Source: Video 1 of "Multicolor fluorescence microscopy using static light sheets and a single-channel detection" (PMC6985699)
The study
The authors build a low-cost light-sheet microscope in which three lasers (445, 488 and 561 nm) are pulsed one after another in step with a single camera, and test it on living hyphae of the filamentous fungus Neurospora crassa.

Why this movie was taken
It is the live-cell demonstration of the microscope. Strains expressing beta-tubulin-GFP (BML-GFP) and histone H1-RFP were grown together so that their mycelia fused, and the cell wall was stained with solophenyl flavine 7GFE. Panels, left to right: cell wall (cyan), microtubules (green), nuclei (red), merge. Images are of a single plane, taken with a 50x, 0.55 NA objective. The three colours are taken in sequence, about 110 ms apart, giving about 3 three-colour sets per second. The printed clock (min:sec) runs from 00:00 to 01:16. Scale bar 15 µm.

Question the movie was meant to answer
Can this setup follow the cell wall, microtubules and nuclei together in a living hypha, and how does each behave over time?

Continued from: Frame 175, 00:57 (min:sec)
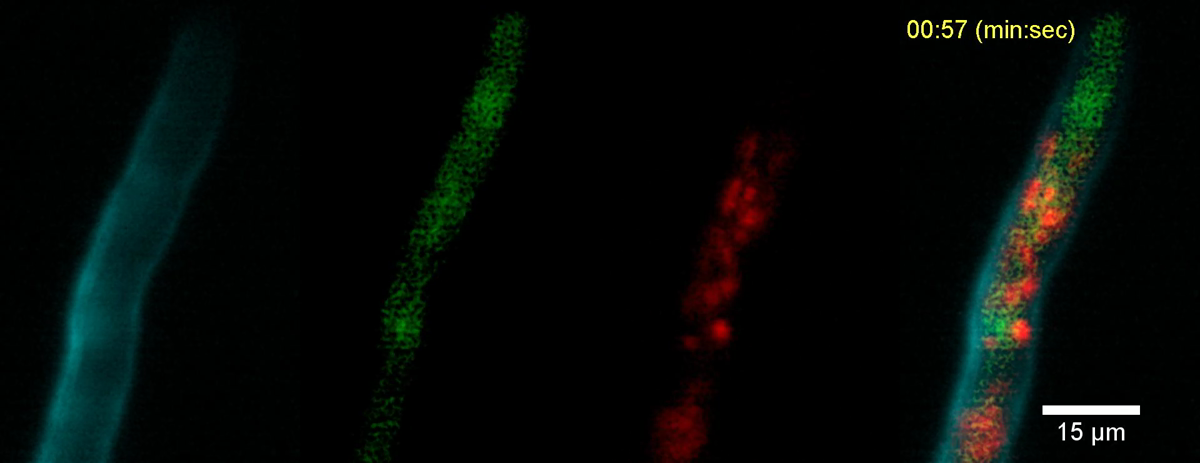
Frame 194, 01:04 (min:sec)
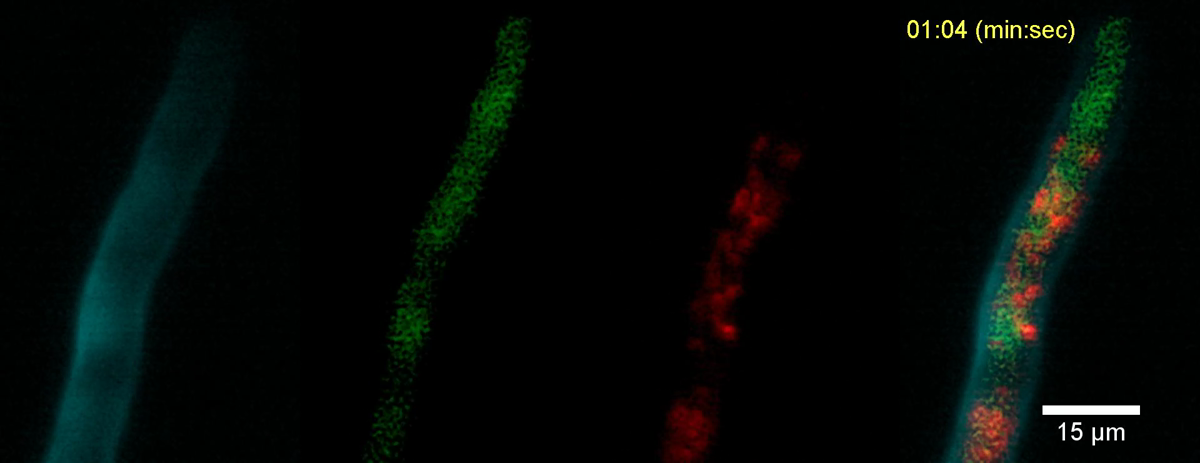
The nuclei settle into slower movement, with most advancing only about 0.2–0.7 µm in five seconds. The runner behind the bend creeps about 0.7 µm further tipward by 00:58, then stops roughly 6 µm behind the next nucleus, having covered only part of the gap. It stops well before contact, so crowding cannot explain this stop; a motor letting go of its track or a slackening local flow could. The small nucleus it overtook fades in place, probably leaving the plane, while the groups ahead and behind hold their order.

At the front of the large group, two nuclei about 2 µm across sharpen on opposite flanks, about 20 µm behind the tip. They lie at the ends of the paths followed by the two slender bodies that had led the group along each flank, and 1–2 µm behind where the foremost pair faded earlier. They are therefore probably those newly arrived nuclei, now halted, although the blur leaves some doubt.

The wall and contents shift sideways together by about 1.4 µm near the end, as the whole hypha or stage moves, and nuclei sharpen as the plane changes. BML-GFP remains dense beside the stalled nucleus and in the apex, without measurable tip extension.

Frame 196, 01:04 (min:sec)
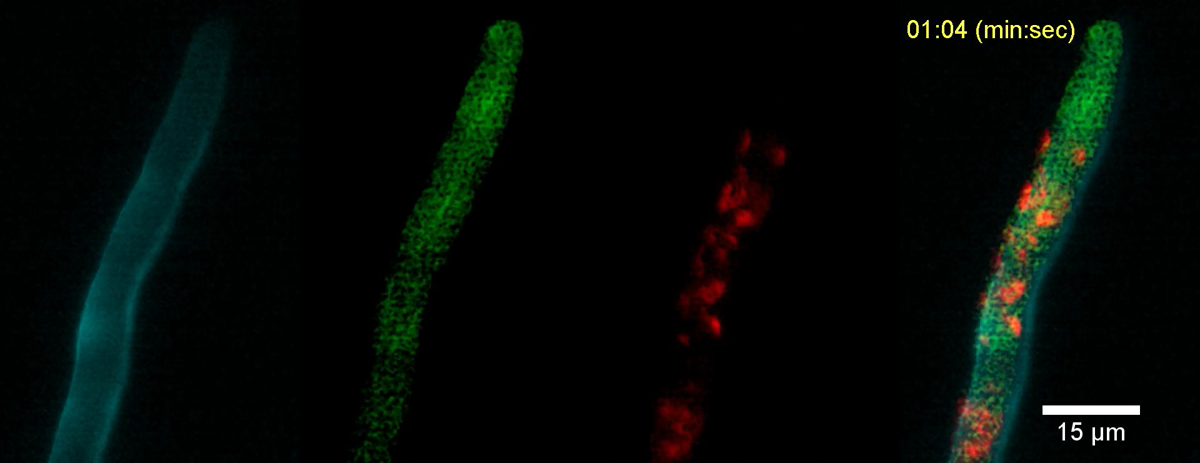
The nuclei and microtubules keep their arrangement while the whole hypha jolts sideways by about 2 µm and comes back into focus in under a second. The foremost nuclei dim, then return sharp in the same relative positions about 20 µm behind the tip, so they changed depth relative to the imaged plane rather than moving along the tube. The other groups keep their order and the gap behind the bend persists, so the nuclear pause continues.

BML-GFP again fills a wide cylinder, including the gap and a rounded apical dome. This fast recovery shows that its earlier narrowing came mostly from the shifted plane, since neither bleaching nor wholesale microtubule loss would reverse so quickly.

The cytoplasm seems pressed against one wall, with some H1-RFP reaching its edge. This is probably misalignment between colours recorded in turn during the jolt, not shrinkage from the wall. The tip has not measurably advanced.

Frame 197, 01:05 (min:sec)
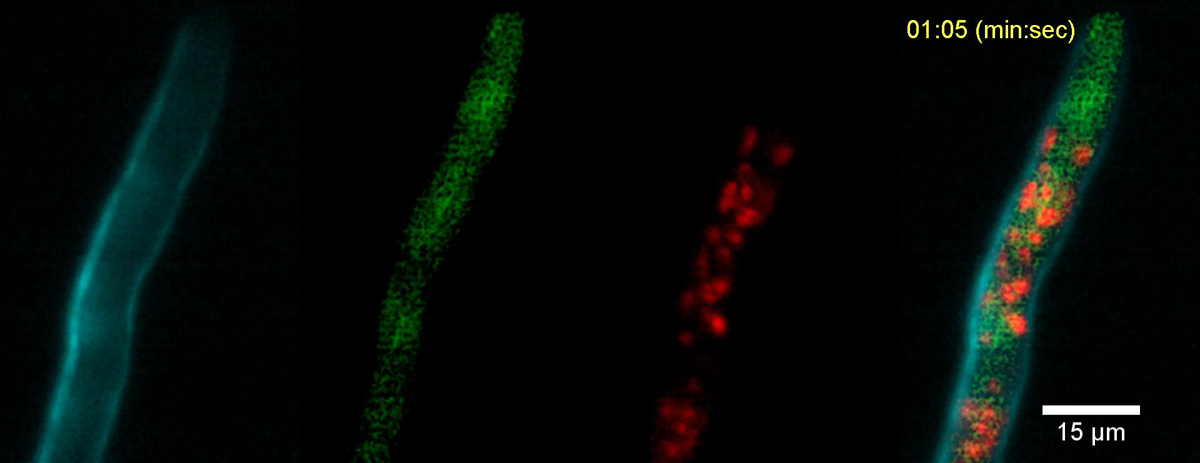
The hypha settles after the jolt with its contents intact and still nearly at rest. Nuclei keep the same order and spacing, with no clear forward step of their own, and the gap behind the bend stays open. The blurred H1-RFP masses resolve into separate bodies about 1.5–2.5 µm across, again showing that crowded nuclei had only overlapped.

The wall outline widens by about 2 µm because one flank moves outward by nearly 3 µm while the other changes little. A living wall could not swell this fast. The hypha has swung back from the jolt, and the narrow outline a moment ago contained only the part shared by its two positions, so its width was not the tube's. BML-GFP and nuclei now lie between the two walls, which supports the earlier reading that the cytoplasm only seemed pressed to one side.

BML-GFP reaches slightly farther at the apex, and the front nuclei shift by only about half a micrometre with it, so the returning position and focus explain this better than growth. Its patchier signal behind the bend probably reflects weak signal, not microtubule loss.

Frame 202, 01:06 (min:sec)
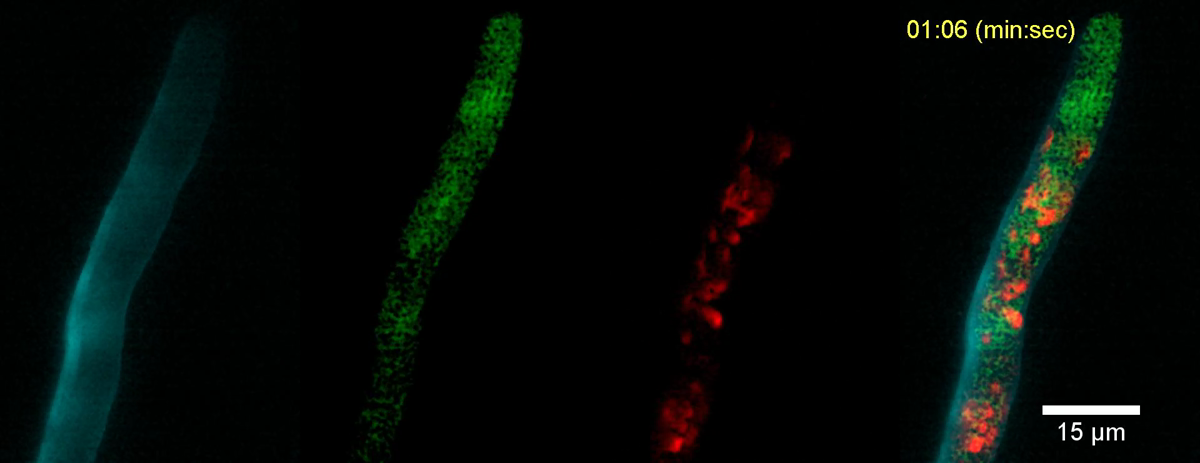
The nuclei remain nearly still: through this second they keep their places to within about 0.3 µm, and none takes a clear step forward. Late in the interval their outlines change abruptly. The foremost pair thins to a sliver and a crescent, and the large forward group becomes irregular and mottled, while small nuclei behind the bend stay where they were. Nuclei can deform when pulled or squeezed, but not all along the hypha at once within a third of a second. The hypha has more likely shifted a little again, and this view, like the one during the earlier jolt, seems to keep only what two successive positions have in common.

The wall supports this. One flank moves inward by more than 1 µm and both dim, so the tube looks about 1–2 µm narrower without having shrunk. BML-GFP still fills the apex and runs between the nuclei, ending at the same place, so no tip extension is measurable and the patchy texture is not evidence of microtubule turnover.

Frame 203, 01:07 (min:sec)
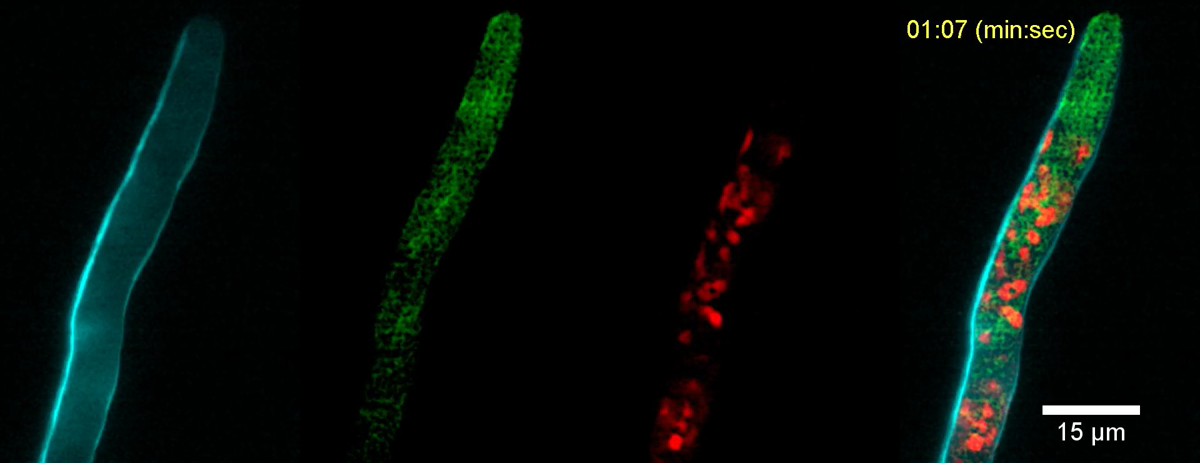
The nuclei stay paused and intact: through this second, the large forward group, the bend nuclei and those behind the gap keep their places to within about 0.3 µm. The mottled H1-RFP masses resolve into compact or elongated bodies as both wall flanks sharpen again, so the abrupt distortion in the last interval came mainly from plane shift or motion, not from nuclei being pulled or squeezed. The foremost pair is the exception, remaining a sliver and a faint patch; these nuclei may still be cut off-centre, or one may really be stretched along the flank.

At the bend, an elongated chromatin body now shows a dark hole roughly 1 µm wide. This could be the nucleolus, which holds little H1-labelled chromatin, or a space between two touching nuclei.

BML-GFP forms a mesh around the nuclei, but its fine texture is near the noise and cannot define individual microtubules. The apex does not measurably advance. One flank stains much more strongly, probably from uneven illumination or tilt rather than a thicker wall.

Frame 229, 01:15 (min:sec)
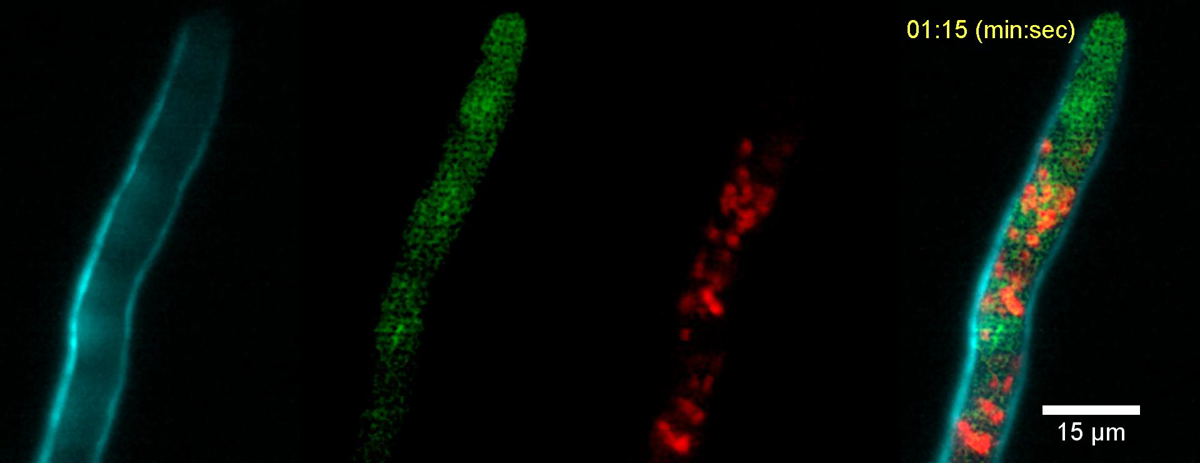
Nuclear transport restarts locally, for only a few nuclei. Behind the gap, a slender nucleus along one flank runs about 4 µm tipward from roughly 01:11, near 1 µm/s, and draws level with a small nucleus that barely moves. The rear group also largely stays put. At the bend, the large nucleus creeps about 2 µm forward, mostly before 01:11, and packs against those ahead, while the small nucleus just behind it moves no more than 0.5 µm. The front of the nuclear column does not advance at all, so the shared drift that earlier accompanied tip extension is now absent there. Such contrasts rule out uniform bulk flow. The runner's lengthened shape fits a pull along microtubules, but uneven flow remains possible and no attachment is resolved.

The dark hole in the bend chromatin closes by about 01:10 as the nuclei regroup, making a space between touching nuclei more likely than a nucleolus, though a plane shift could also hide one.

The walls blur and one foremost nucleus fades, suggesting defocus, while the sliver beside it rounds up and ends up to 1 µm farther back. BML-GFP persists throughout; its bright cross-lines at the bend are probably light-sheet striping. The apex does not measurably advance, so growth and forward drift of the front nuclei are quiet together.

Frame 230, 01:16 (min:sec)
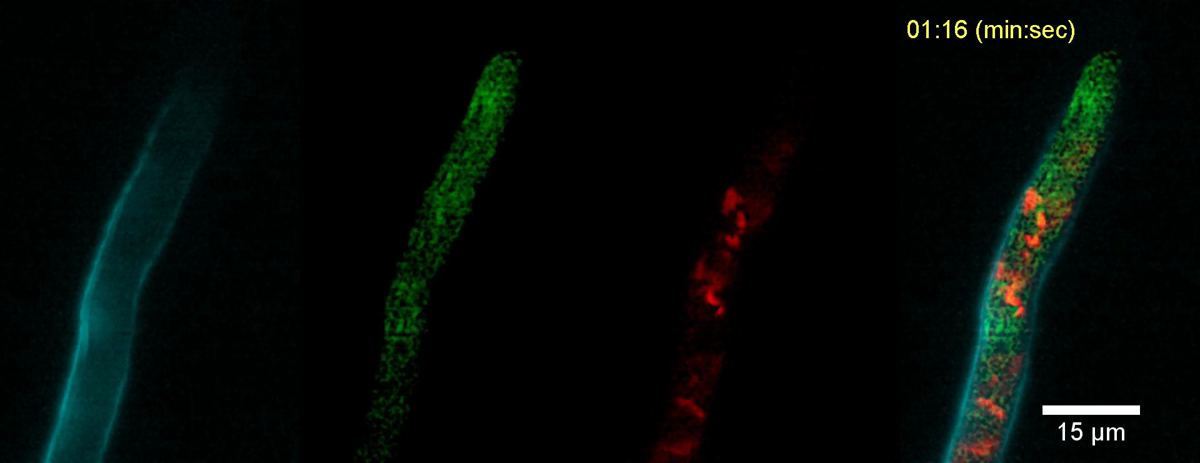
Nothing reliable can be read about the living hypha in this last picture. It appears to show the apex 6 µm farther back, yet the apical outline is that of 00:00, and the H1-RFP slivers and curved pieces lie only where nuclei of 00:00 happen to overlap those of a moment ago. The picture therefore almost certainly combines the movie's first and last moments, through processing or looping, and keeps only what they share. The hypha has not retracted, the nuclei have not been cut or deformed, and the fading of the small nucleus behind the bend and of the recent runner says nothing about where they went.

The last dependable view, about a third of a second earlier, shows an intact, polarized hypha with BML-GFP reaching the apex. Over the movie, all three structures could be followed: a stable lateral wall, BML-GFP persisting to an apex that extended slowly until about 00:41, and nuclei carried tipward in a slow shared drift with brief individual runs on top. Individual microtubule turnover and the force behind the runs remain unresolved.

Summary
A *Neurospora* hypha is a shared tube that grows by adding wall at its apex. In this species, microtubules and cytoplasmic flow are known to help move its nuclei. Here the lateral wall held its shape, lengthwise BML-GFP strands reached into the apical dome, and many nuclei followed behind a nucleus-poor tip.

Two kinds of nuclear movement were superimposed. Most nuclei drifted tipward together at about 0.1–0.2 µm/s, unsteadily, from 00:00 to about 00:50; the drift then weakened and was absent among the front nuclei after 01:07. On top of it, single nuclei made short runs, notably at 00:00–00:05, 00:18–00:20, around 00:32, 00:46–00:57 and from 01:11.

The apex extended while the lateral wall stayed fixed. With both walls sharp, it gained about 2.5 µm between 00:17 and 00:41, near 6 µm/min. It probably also grew before 00:17, but focus changes inflate that part. I saw no advance afterward, near the field's edge. The drift, roughly 8 µm/min up to 00:41, is close to this rate and to the 8–9 µm/min reported for nuclei carried by bulk flow (PMC8509652). The 01:16 picture combines the first and last moments and should be ignored; there was no retraction.

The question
The movie answers this partly. The setup clearly follows all three structures in one living hypha: 00:26 and 00:41 show both wall flanks, microtubule strands and separate nuclei. The lateral wall stays stable and stains weakly at the apex. The microtubule array persists lengthwise, but strands blur at 00:16 and 01:04, so growth and shrinkage of individual microtubules cannot be measured. Nuclei are followed best. Shifts of plane and a sideways jolt around 01:04 make nuclei appear, fade or seem to merge; during fast motion the colours can be misaligned, and some pictures (01:04, 01:06) show only what successive positions share. Neither nuclear attachment to microtubules nor the force moving nuclei is shown.

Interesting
1. Single nuclei ran 2–5 µm, the fastest at about 1–1.5 µm/s, past neighbours that only crept. I am fairly sure of the contrast, but not of its cause: motor pulling or uneven flow. Brief forward movements up to 74 µm/min are reported in wild-type hyphae (PMC8509652). Tracking inert particles beside nuclei in 3D, with and without a microtubule inhibitor or in dynein mutants, would separate these.

2. The shared drift ran at nearly the speed of the tip, and both were quiet after 01:07. This suggests that flow filling the growing tip carries the nuclei. I am moderately sure, because growth after 00:41 is hard to see near the field's edge. Following many hyphae whose growth rate changes, with a flow tracer, would test it.

3. Nuclei stopped short of the apex. The foremost pair at 00:16 lay 16–19 µm behind the tip, and two nuclei that advanced along opposite flanks around 00:50–00:58 halted about 20 µm behind it. Something may exclude nuclei from the apex, or supply may be matched to growth. Out-of-plane nuclei blur the boundary; fast volume imaging after microtubule or actin disruption could test this.

4. Wall stain faded toward the apex even when the flanks were sharp (00:41). Young wall may be thinner or bind less dye; I am only moderately confident, since lighting could contribute. Rotating the hypha in the sheet and using a second wall or chitin-synthase marker would test it.

